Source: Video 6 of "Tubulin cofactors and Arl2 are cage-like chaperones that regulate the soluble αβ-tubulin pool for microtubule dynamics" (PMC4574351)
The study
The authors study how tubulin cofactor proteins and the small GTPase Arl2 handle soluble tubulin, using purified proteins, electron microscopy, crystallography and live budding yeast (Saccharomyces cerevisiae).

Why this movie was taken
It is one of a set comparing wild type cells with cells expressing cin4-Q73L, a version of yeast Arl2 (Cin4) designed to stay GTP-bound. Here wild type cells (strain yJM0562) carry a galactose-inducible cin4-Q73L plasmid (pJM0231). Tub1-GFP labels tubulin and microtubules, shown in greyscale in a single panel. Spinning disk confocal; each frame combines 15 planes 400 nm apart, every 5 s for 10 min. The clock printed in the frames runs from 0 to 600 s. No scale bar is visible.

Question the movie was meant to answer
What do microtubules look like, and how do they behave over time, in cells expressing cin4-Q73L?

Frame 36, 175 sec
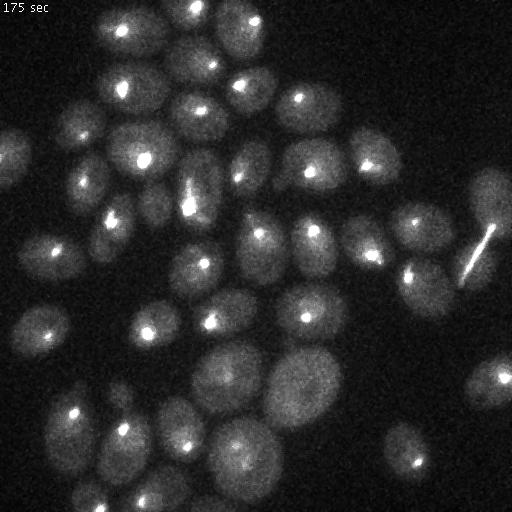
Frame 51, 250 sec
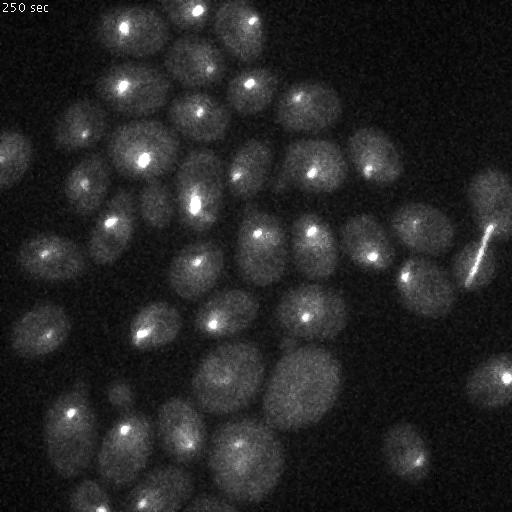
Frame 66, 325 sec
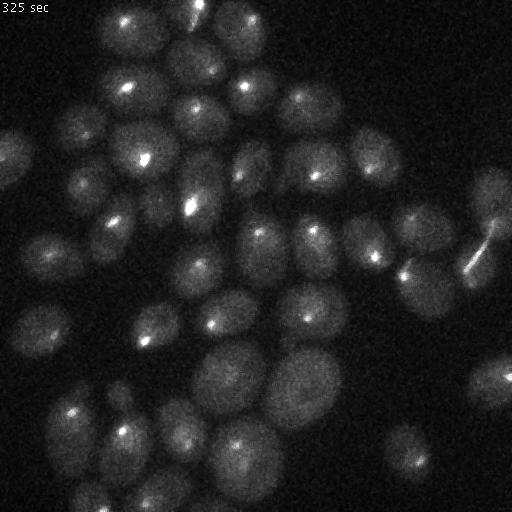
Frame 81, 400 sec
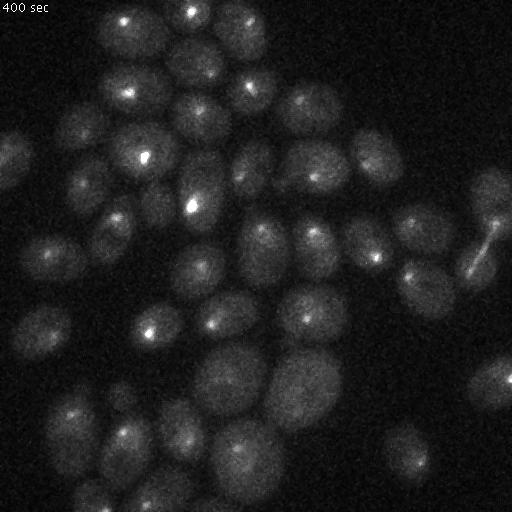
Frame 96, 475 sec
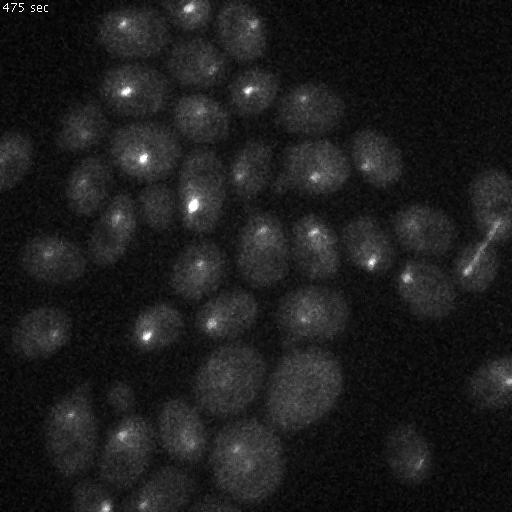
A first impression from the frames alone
The presumed spindle thins one half at a time in two separate steps. Seen: the half nearer and beyond the neck thins around 250-260 s and the half in the lower cell body thins around 350-365 s, leaving a thin continuous core with end spots. The earlier notes report that other foci do not drop equally at those times. Inference: microtubule sets from opposite poles may depolymerise separately, each stopping at a crosslinked midzone. This would be a route of spindle loss that leaves the overlap intact. A cytoplasmic bundle lying along the spindle could mimic one step.

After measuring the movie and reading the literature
Some yeast spindle halves thin at different times
In 3 of 9 bar-like yeast spindles examined, including one in normal control cells, one half of the spindle lost about half or more of its tubulin signal before the other half did, while a thin continuous thread still joined the two ends.

What cannot be tested comes first: there is no pole, midzone or nuclear marker and no low-light control, so whose microtubules are lost, what stops the loss, and why, stay open.

The thick bar at the right edge does thin one half at a time. The half at and beyond the neck falls to 0.50-0.60 at 257.5 s while the other half stays at 0.97; the other half falls to 0.47-0.67 between about 342 and 367 s while the first stays at 1.00. The boundary is at the bar's midpoint. Thirty-four other foci fall only 7-8% and the bar's width hardly changes, so focus, bleaching and display scaling do not explain it. A thin thread remains to the end. It is not perfectly clean: both halves dim together near 330 s (0.85 and 0.80), and loss near the middle starts before step 1.

Of 9 bar-like spindles examined in four movies, 3 show clear half-by-half loss: this bar, one in wild-type Video 4, and one in Video 5. One is suggestive, one is against (Video 7, nearly simultaneous) and four could not be scored. In Video 4 the upper half is already dim while the lower is bright; the lower half clears at about 50-70 s and the thread breaks centrally at about 136 s. In Video 5 spindle A the centre and right half clear at 288-328 s, most of the left at 342-358 s, and the thread breaks from about 408 s. These were chosen by eye and give no frequency.

If each half shrinks back to its own pole, loss should travel from midpoint to pole. That is resolved in 3 of 6 halves (r 0.94, 0.97, 0.90). It is absent in one (r -0.01), unresolved in the abrupt first step of the main bar, and reversed in the upper half of Video 4. So the mechanism is supported for some halves only, and the first reader's crosslinked midzone stop is untested.

The best reading is ordinary late-anaphase disassembly, with halves thinning at different times before a residual thread breaks. It does not require Cin4-Q73L, since one wild-type spindle shows it. Astral overlap and light damage remain possible for individual steps; in Video 4 the astral arm is seen apart from the bar.

Figure 8 and the passages read in the source paper analyse astral microtubules in preanaphase cells and do not report this. The nearest paper opened, PMC4957831, times spindle disassembly with GFP-Tub1 as a single event; the order within halves is what is left. A 2010 disassembly study could not be reached and may already show it.

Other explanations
(1) Cytoplasmic (astral) bundle along one half, shrinking or swinging away: about 20%. For: astral bundles occur at these poles (main frames 46-66; Video 4 frames 6-15); the lower astral signal fades near step 2; step 1 is abrupt. Against: boundary at the bar's midpoint for both steps; no displaced bundle in the difference image; astral arm seen separately in Video 4.
(2) Illumination damage or severing: about 15% as the main cause. For: heavy bleaching and general microtubule loss in every movie; abrupt step 1; the joint dimming near 330 s. Against: the Video 4 event is within the first 70 s and disassembly is normal late in mitosis. Not testable without a low-light control.
(3) Focus jump, tilt, display change or gradual bleaching alone: under 3%. Against: the other half of the same bar is flat at each step (0.97, 1.00); 34 foci fall 7-8%; widths and cytoplasm change little.
(4) Cin4-Q73L-specific effect: under 5%. Against: clear in one wild-type spindle (Video 4). An effect of Cin4-Q73L on rate or frequency is untested.

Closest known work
Nearest opened: PMC4957831 (passages): budding yeast GFP-Tub1 time-lapse of spindle disassembly relative to ring constriction; Kip3 needed for timely disassembly. Same: late spindle disassembly in the same organism and label. Left as new: order and timing of loss within each half before the break; in what I read disassembly is one event.
PMC9672857 (opened, passages): 14% of wild-type early anaphase spindles have less tubulin at the bud side; more in Spc110 mutants. Resembles the intermediate state here, but static and early anaphase.
PMC9018073 (opened, passages): fission yeast anaphase B, rescues at midzone edges keep pole-to-midzone microtubules stable; here that part is what is lost. Cites Woodruff 2010.
PMC5192431 (opened, passages): review; budding yeast has fewer than 10 interpolar microtubules; EM shows kinetochore microtubules lost as spindles elongate; kinesin-8 in disassembly.
Woodruff et al. 2010 (spindle disassembly by distinct subprocesses) is recalled from memory, searched for and not reached; it may already show this.

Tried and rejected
Logistic fits of single 4-row bins were unstable; change-points on a straight-axis reslice were used instead. An automatic half-specific scan ranked the main bar's two steps first in that bar, but in other spindles it picked core breakage or elongation artefacts, so it supports the main bar only. In Video 5 C a right-half loss at about 285 s in the kymograph was not upheld in the frames, where a gap changes as the spindle lengthens. A general midpoint-to-pole front was dropped: 3 of 6 halves only. Absolute speeds are not given because no pixel size is available.

